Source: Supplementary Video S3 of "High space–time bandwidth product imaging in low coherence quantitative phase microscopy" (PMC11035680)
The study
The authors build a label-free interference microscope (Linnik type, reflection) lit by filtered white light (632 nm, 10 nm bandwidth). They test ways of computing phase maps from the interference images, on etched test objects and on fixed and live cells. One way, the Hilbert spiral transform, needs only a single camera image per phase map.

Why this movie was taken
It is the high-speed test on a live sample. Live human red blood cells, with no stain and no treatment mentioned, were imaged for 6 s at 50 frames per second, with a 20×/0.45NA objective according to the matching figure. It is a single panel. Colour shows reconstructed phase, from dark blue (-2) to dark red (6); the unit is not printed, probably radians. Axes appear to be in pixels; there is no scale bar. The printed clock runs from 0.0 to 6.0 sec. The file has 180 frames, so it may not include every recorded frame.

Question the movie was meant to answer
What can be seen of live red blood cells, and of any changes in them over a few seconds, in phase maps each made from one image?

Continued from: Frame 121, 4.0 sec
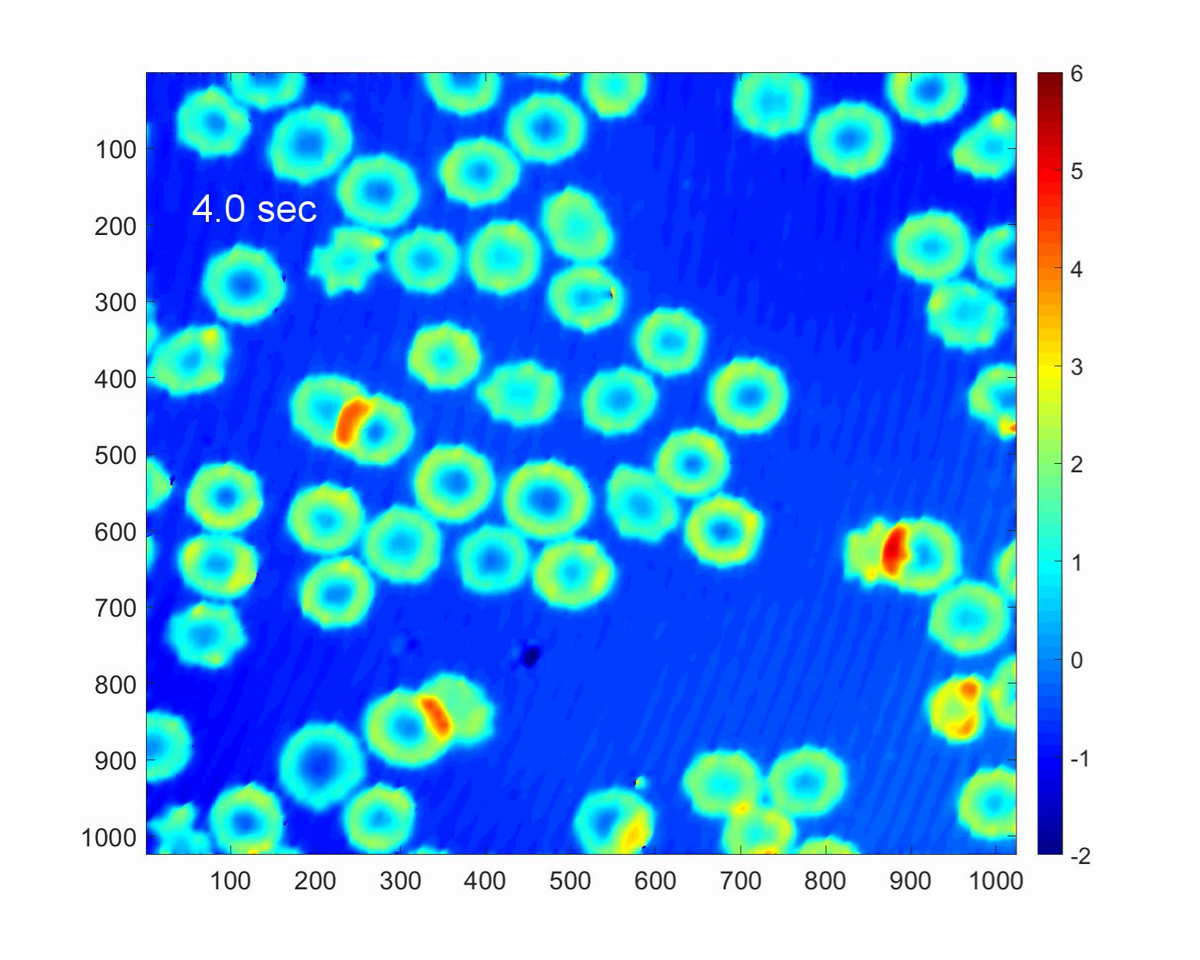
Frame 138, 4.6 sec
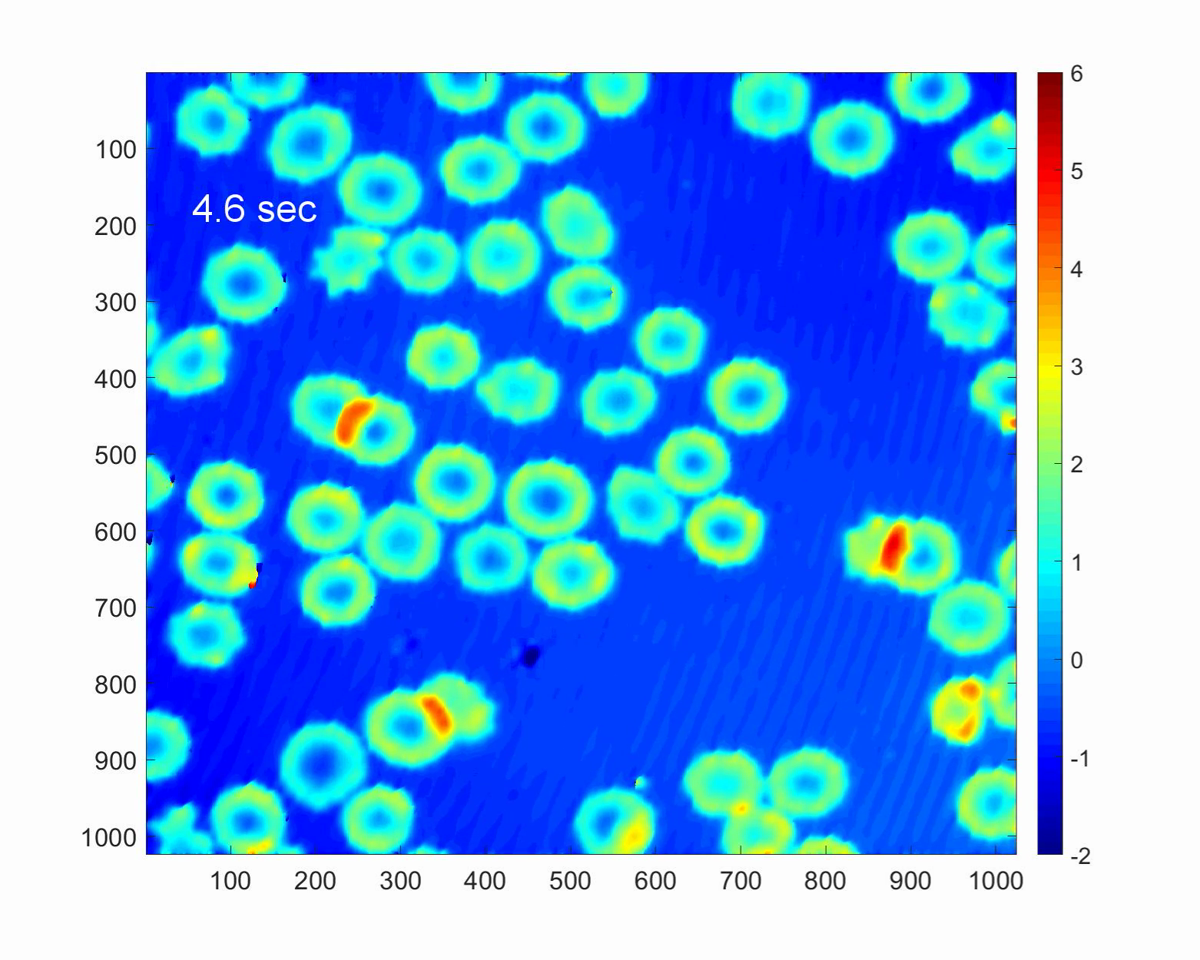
The red cells settle into a quieter spell across most of the field: they still shift within their loose contacts, but no cell changes shape class. The scalloped cell barely turns, and its dimple and rim bumps stay nearly in place, so its earlier rocking has paused. Its right corner is slightly blunter, which suggests a small tilt and argues against steadily advancing crenation.

The oval cell moves by about 3% of its diameter, more upward than right, and the top cell makes a smaller step the same way, while its thicker rim shifts from lower right towards lower left with its outline barely turning. A slight tilt or membrane bend would redistribute phase like this without moving haemoglobin between cells. The oval cell's marginal phase error returns within about 0.1 s and persists, too fast for real mass gain, so its apparently broader right flank is unreliable.

The left-central and lowest pairs hold their stacking, so the latter's sliding has paused. A new overlap is meanwhile forming at the lower left edge: a discocyte there and a neighbour entering from outside the field come to lie across each other, and a bright band grows smoothly along their shared rim, reaching phase 3 or more. Stacked haemoglobin explains this gradual rise better than an unwrapping jump.

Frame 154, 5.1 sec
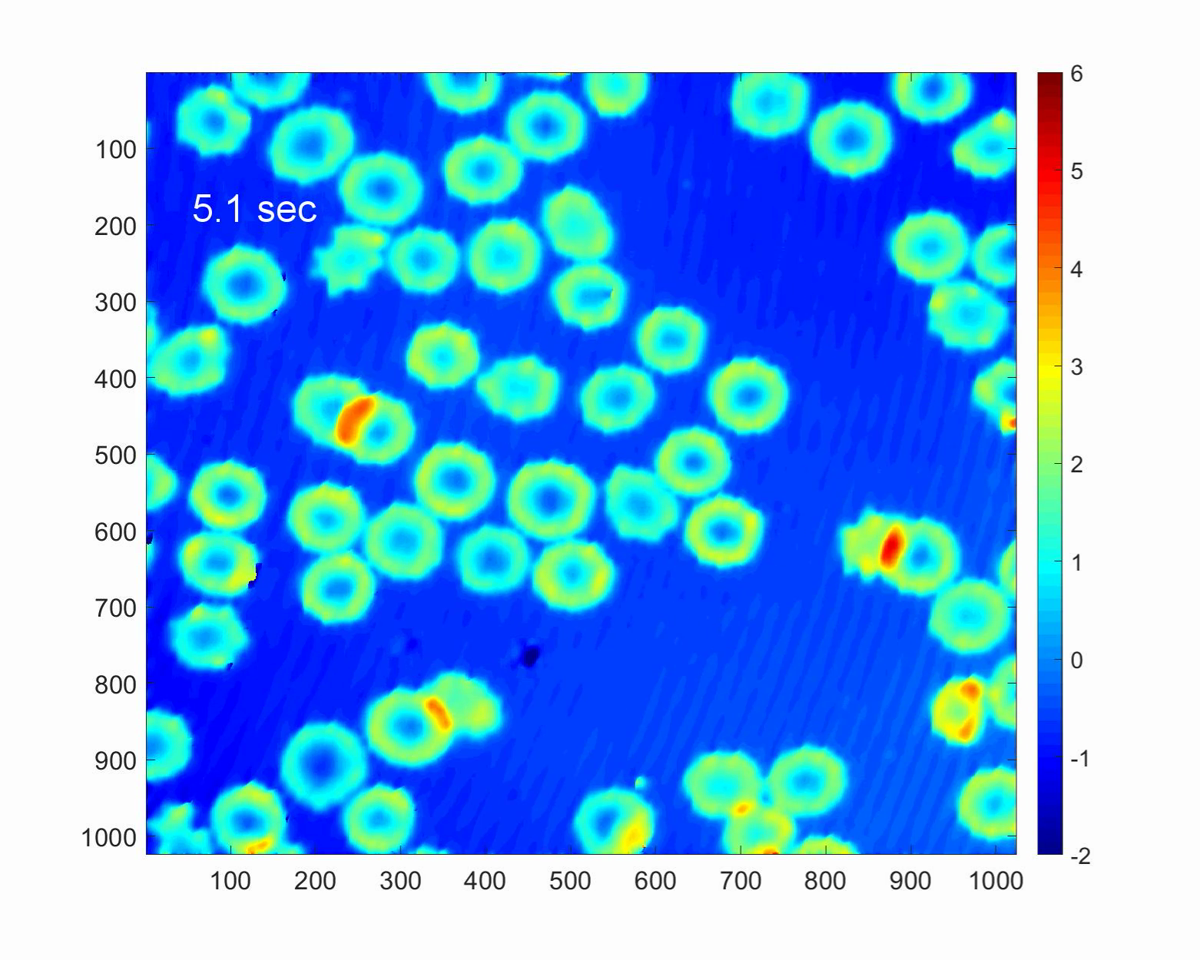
The overlapping red cells slide again, in both directions. In the lowest pair the pause ends: the high-phase band loses over a third of its area and the right-hand cell extends further out by nearly a tenth of a diameter. In the far-right pair the band also shortens, by about a quarter, as the spiky partner edges outward and up around its neighbour. At the lower left edge the opposite happens: the newly overlapping cells stack further, and their shared band lengthens and rises to about 3.6. Cells that part and stack this readily are probably only weakly adhesive, although tilt could contribute. The left-central pair remains stacked, with no clear separation.

The loosely held single cells shift each in its own direction and without changing shape class. The scalloped cell moves down by about 4% of its diameter, slightly widening its gap from the oval cell. Its neighbour to the right moves up by about 5%, and the top cell shifts right by about 3%. Such divergent steps fit Brownian motion of individually tethered cells better than one strong current. The scalloped cell's right corner sharpens again after blunting, so reversible tilt or membrane bending is likelier than steady crenation.

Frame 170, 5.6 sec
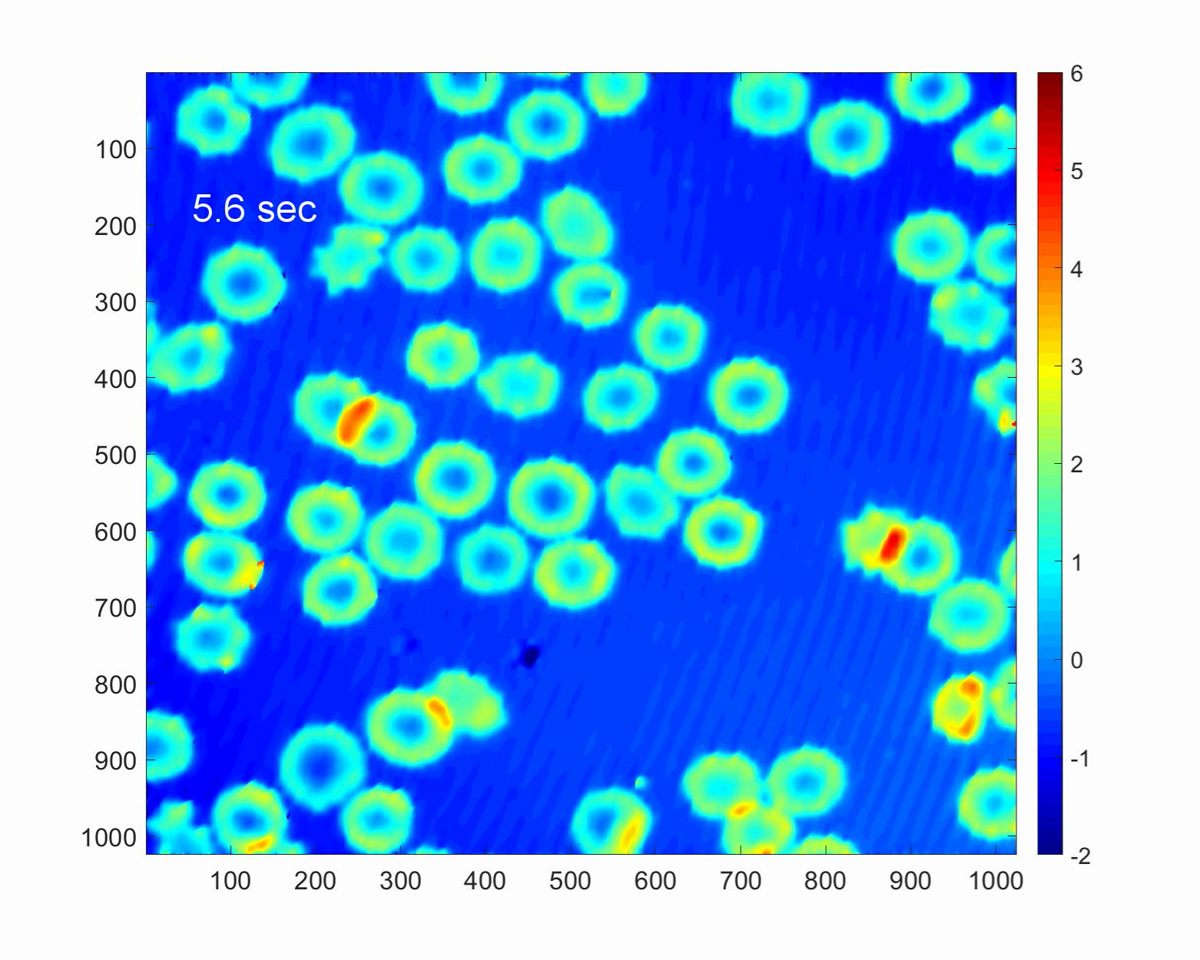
The oval and scalloped red cells now drift to the right together, while other cells shift in other directions. The oval cell moves by about 4% of its diameter. The scalloped cell moves by about 6–7%, roughly 0.5 µm, mostly in the second half of the interval. Its lower rim bump travels farther than its upper one, so it also turns by about 5°, the same way as before 4.0 sec. The top cell slips slightly left, and the neighbour to the right drops back down, undoing part of its rise. Because the oval cell's rightward steps keep accumulating, my purely Brownian emphasis was too strong: a weak local current may bias cells that are otherwise jostling around loose contacts.

The oval cell's marginal error flips from about −2 to 4 or more, close to one 2π cycle if the unit is radians, confirming ambiguous unwrapping rather than added haemoglobin.

In the lowest pair, the right-hand cell edges out slightly again; the other large overlaps hold. The echinocyte-like cell keeps its spikes.

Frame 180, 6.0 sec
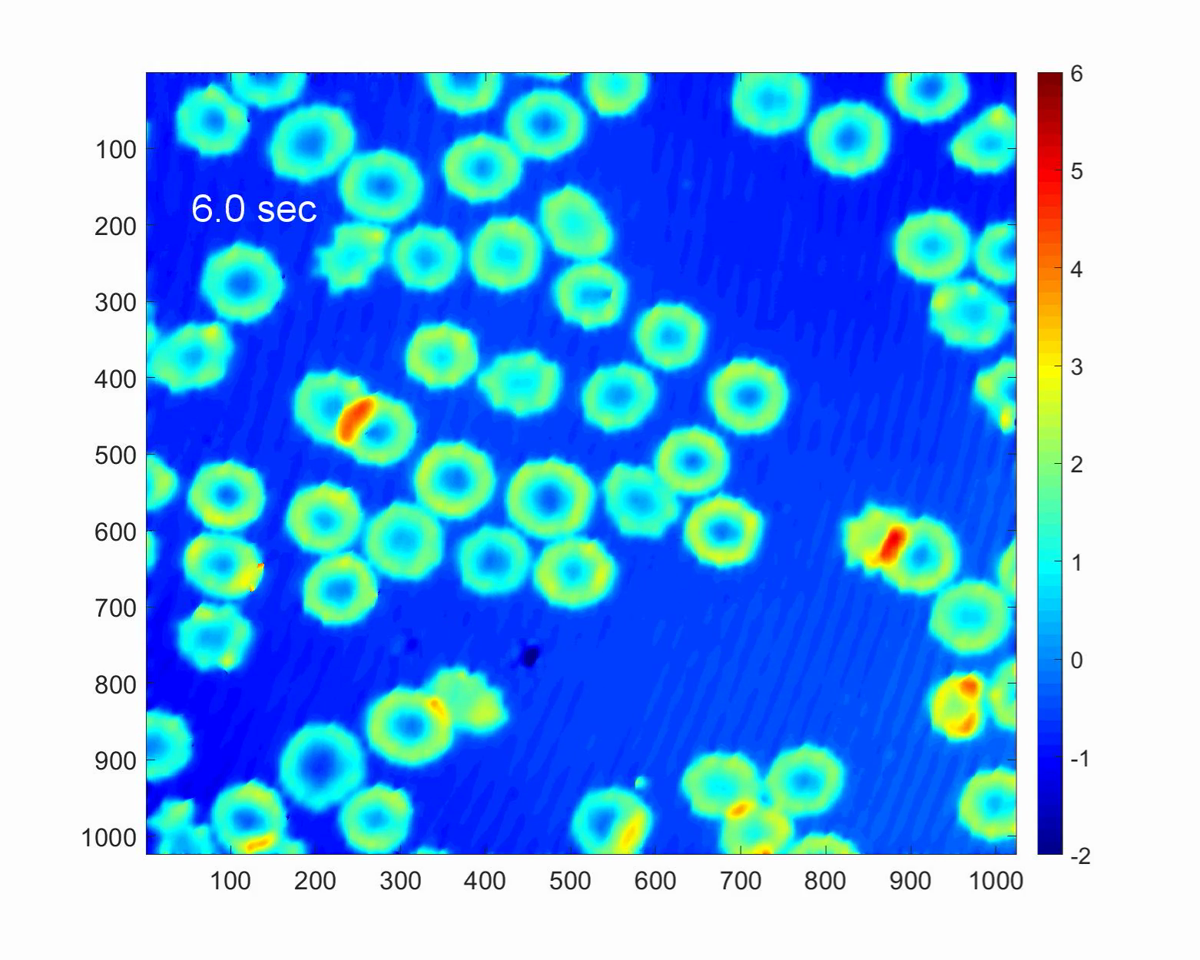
The loosely held red cells end the six seconds still rocking on the glass, with no discocyte seen becoming an echinocyte and no loss of the spiky cell's spikes. The scalloped cell moves right again by about 4% of its diameter, but this time its upper rim bump travels farther than its lower one, so it turns back by a few degrees. Its dimple broadens and looks more angular, probably through tilt or bending of the flexible membrane. The oval cell stops moving right and shifts down by about 2%, narrowing the gap between them, while the neighbour to the right hardly moves.

These steps differ from cell to cell, as Brownian motion around loose contacts would make them. Averaged over about forty cells, though, there is still a small upward step here, as in every earlier interval. By the end, thirty of 41 cells lie clearly higher in the frame than at the start and two clearly lower. A slow shared drift, probably a weak current in the medium, therefore adds to the jostling. It is not the stage moving, because a few cells have not moved at all.

In the lowest pair, the overlap band shrinks by more than half in area and its peak phase falls to about 3.3, so the two cells now barely overlap, though tilt may contribute. The left-central pair stays stacked. Nanometre-scale flicker remains unresolved by these comparisons.

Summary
Human red cells are flexible, haemoglobin-filled bags without motility machinery, so outside forces move them. From 0.0 to 6.0 sec the cells jostled and rocked on the glass while most kept their discocyte rim and dimple. The scalloped cell turned by roughly 5–10° before 2.7 sec, reversed by 4.0 sec, and ended about a fifth of a diameter to the right, turned by about 15°. Beneath the individual jostling lies a slow shared drift: over 41 cells the mean displacement is about 7% of a diameter up and 5% right in the frame (roughly 0.5 and 0.4 µm, assuming normal cell size), with a cell-to-cell spread just as large. Some cells, including those near the bottom edge, did not join it, and the background spot stayed put. Brownian motion of loosely held cells plus a weak current is therefore likeliest.

The largest event was in the lowest pair. Its right-hand cell slid out by about half a diameter in bursts, revealing an irregular outline, as overlap phase fell from nearly 5 to about 3.3 (0.0, 2.7, 4.0, 5.1, 6.0 sec). Elsewhere overlaps formed as well as parted: a new stacked band grew at the lower left edge from about 4 sec, and the far-right pair's overlap grew until 1.9 sec and shrank after 4.6 sec. The left-central pair stayed stacked. No visible discocyte–echinocyte conversion occurred.

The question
Partly. Single-image phase maps show living cells' biconcave form, spiky or scalloped variants, and stacked haemoglobin where cells overlap (0.0 sec). They also follow drift, rocking, and pairs separating or stacking over seconds (compare 0.0, 3.3 and 6.0 sec). Shape changes within cells are less certain: the scalloped cell's dimple broadens between 5.1 and 6.0 sec, but tilt or reconstruction error could contribute. Sudden extremes at the oval cell's margin (1.9, 3.3, 5.1 sec) are unwrapping errors, not haemoglobin gain. Nanometre flicker is not shown: phase on cell rims varies from frame to frame more than in quiet background, but the noisiest background varies about as much. It would need per-pixel phase traces from all recorded frames, with fixed cells as a control.

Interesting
1. The spiky-looking cell leaving the lowest pair moved roughly 4 µm, assuming normal cell size, further than its discocyte neighbours, and the spiky partner in the far-right pair also moved about a fifth of a diameter. Such cells may slide off their partners under gravity, or projections may reduce contact. The movements are clear, the cause a guess. Tracking many spiky and smooth cells, with focus stacks and flow beads, would separate these.

2. A touching pair at the bottom edge shows high overlap phase at 0.0 sec, loses it by 1.9 sec, and regains about half of it by 5.4 sec. The change is gradual, which favours rims sliding apart and back over an unwrapping jump, and with the new overlap at the lower left edge it suggests weak, reversible contact. Varying plasma protein or dextran, which promote red cell aggregation in other work [PMC5554189, PMC9670059], would test this.

3. The scalloped cell's rim reads about 1.2, against 2.0–2.2 in most neighbours, apart from its bumps. A large smooth discocyte beside the lowest pair reads just as low, so a low rim does not require scalloping. Either cell may be flatter, tilted or poorer in haemoglobin; low confidence. Integrate phase over the whole cell and measure volume and haemoglobin concentration independently.

